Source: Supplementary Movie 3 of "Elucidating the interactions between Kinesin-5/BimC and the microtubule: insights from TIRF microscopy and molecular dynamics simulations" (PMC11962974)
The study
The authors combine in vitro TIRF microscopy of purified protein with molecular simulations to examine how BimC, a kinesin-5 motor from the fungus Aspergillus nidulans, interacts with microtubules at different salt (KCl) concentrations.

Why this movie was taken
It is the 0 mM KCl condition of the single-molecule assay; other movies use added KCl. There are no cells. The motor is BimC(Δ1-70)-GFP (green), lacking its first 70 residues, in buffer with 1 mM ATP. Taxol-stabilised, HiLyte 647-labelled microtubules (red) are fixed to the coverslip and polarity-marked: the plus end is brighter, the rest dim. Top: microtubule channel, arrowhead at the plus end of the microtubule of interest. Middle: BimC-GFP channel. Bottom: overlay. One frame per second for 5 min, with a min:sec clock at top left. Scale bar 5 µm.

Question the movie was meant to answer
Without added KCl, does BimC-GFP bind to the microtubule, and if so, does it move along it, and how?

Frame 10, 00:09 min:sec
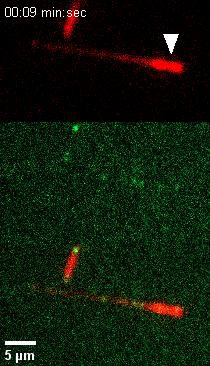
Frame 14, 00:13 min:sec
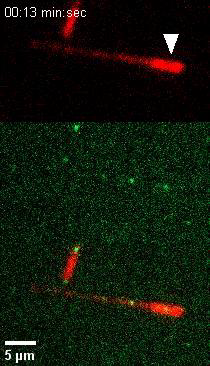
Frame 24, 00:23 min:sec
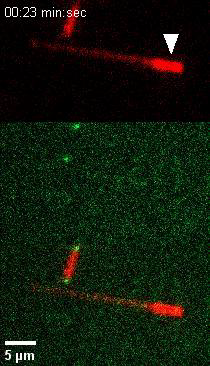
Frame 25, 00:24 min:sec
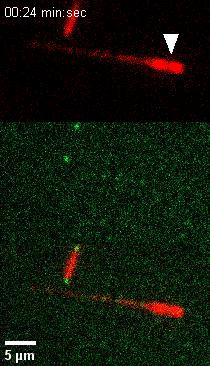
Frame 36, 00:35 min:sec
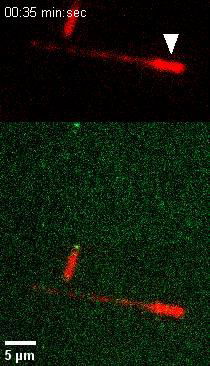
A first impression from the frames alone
BimC lacking its first 70 residues walks repeatedly toward the minus end with no added KCl. Seen: several runs (0:03-0:27, 2:18-2:34, 3:56-4:08, 4:38-4:55) head toward the dim minus end at about 0.2-0.5 µm/s, while other motors on the same lattice stay still. No sustained plus-ward run is seen on this track. Known: the yeast kinesin-5 Cin8 makes minus-end runs at high ionic strength and can turn plus-ward under other conditions. Inference: minus-end motility here needs neither high salt nor residues 1-70, so BimC's directional control may differ from Cin8's. The truncation could itself have changed direction.

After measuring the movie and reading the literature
Fungal motor walks minus-ward without salt, as published
On the one fully visible marked microtubule, a shortened fungal mitotic motor walks steadily toward the dim (minus) end in buffer without added salt, exactly as the paper reports; on a second, cropped microtubule motors walk toward the tip of its bright segment, and its polarity cannot be settled from this crop.

What could not be tested comes first. These files hold no known plus-end motor, no full-length BimC, no moving motors at other salt levels and no uncropped field. Cause, the role of residues 1-70 and any contrast with Cin8 therefore stay untested.

The observation itself is real. On one marked microtubule in one movie, 14 of 15 directed runs that I picked go toward the dim end, at 112-474 nm/s; the exception is a 2 µm plus-ward hook at frames 38-45. A search that does not choose runs agrees: 0.72% minus-ward against 0.02% plus-ward at 2.5 px/s, on both the dim lattice and the bright cap, and shuffling the frames removes it. At slow slopes the plus-ward value rises to 0.53% against 1.75%, probably leakage from broad static spots. My mean, about 340 nm/s, is lower than the published 425. The three KCl movies show no moving motors.

It is also the paper's own result. Fig. 1C is the kymograph of this movie, and the text and movie legend state processive minus-end motility, n = 123.

The interpretation is partly supported. Motion toward the marked minus end without added KCl or residues 1-70 is what the construct and buffer show, if the mark is right. A different directional control from Cin8 is not shown: landing is lost by 50 mM KCl, and the Cin8 study's "low" ionic strength, 0.172 M, is far above this 15 mM PIPES buffer. N-terminal extensions affect direction in related yeast motors, so the truncation could matter.

One measurement goes against a simple reading. A second microtubule enters from the top edge; its lower 4.4 µm is bright and its red signal falls to about dim-lattice level at the edge. All 8 picked runs go toward the free tip of the bright segment, where GFP collects, and the unpicked search agrees at slow slopes, 2.15% against 0.44%, but not convincingly at fast ones. By the authors' convention this would be plus-ward. I do not think it overturns the result: the track is cropped, and a blurred tip with GFP 0.4 µm beyond it would fit an unresolved dim stub, though a channel offset of similar size is also possible. The Methods passages and SI text I read give no known-motor polarity check; an earlier paper with a near-identical recipe had one.

Verdict: confirmed and already published. I give true plus-ward motion on the second track about 10%; the uncropped recording or a kinesin-1 control would decide it.

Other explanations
1. Diffusion or drift: below 1%. Strong one-way bias beside static spots, lost on shuffling.
2. Polarity mark inverted on the long microtubule: about 8%. For: the second track's opposite sense relative to its bright segment. Against: NEM-tubulin capping is designed to mark plus ends; the published result is minus-ward, though it relies on the same mark.
3. Second microtubule atypically labelled (bright minus-end growth, end-to-end joining, or a short dim stub at its free tip), so motion there is also minus-ward: about 70% as the explanation of that track. For: its bright tip is blurrier than the marked plus tip (3.3 against 2.4 px) and GFP peaks 2.6 px (0.4 µm) beyond it. Against: no stub is resolved, and GFP at the long track's dim end peaks 1.7 px inside its red edge, so channel offsets of about this size are possible.
4. BimC goes plus-ward on the second track: about 10%.
5. Truncation set the direction: untested.
6. Aggregates rather than single motors: not excluded for bright, slow or static spots; no intensity calibration.

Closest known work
Nearest: PMC11962974 (opened), the source: same result, same movie; nothing is left as new in the reader's finding.
PMC4877575 (passages opened): Cin8 becomes more minus-directed as ionic strength rises; its "low" is 0.172-0.187 M, far above BRB15 without KCl, so the two are not matched.
PMC8232732 (passages): Cin8, Kip1 and Cut7 are bidirectional; N-terminal extension, tail and loop 8 affect direction. No BimC direction in the passages read.
PMC5685778 (passages): single Cin8 and Cut7 prefer minus ends; ionic strength, motor number or crowding proposed.
PMC5216134 (passages): Aspergillus kinesin-14 KlpA, near-identical marking recipe with a kinesin-1 control; different motor.
Left over, not in what I read: the second microtubule's motion toward its bright tip, one track, polarity unknown.

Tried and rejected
Duplicate or spliced frames: none. Panel-edge shading as the cause of the second microtubule's dimming: edge background flat at 11-13. Clock text over the red panel: avoided by using the overlay panel. An absolute threshold in the slope search was dominated by static spots (6.85% against 4.86%), so robust SD was used. Hand-picking as the source of the bias: rejected by the unpicked search on both tracks, except at fast slopes on the short one. One slow-spot fit returned nothing.

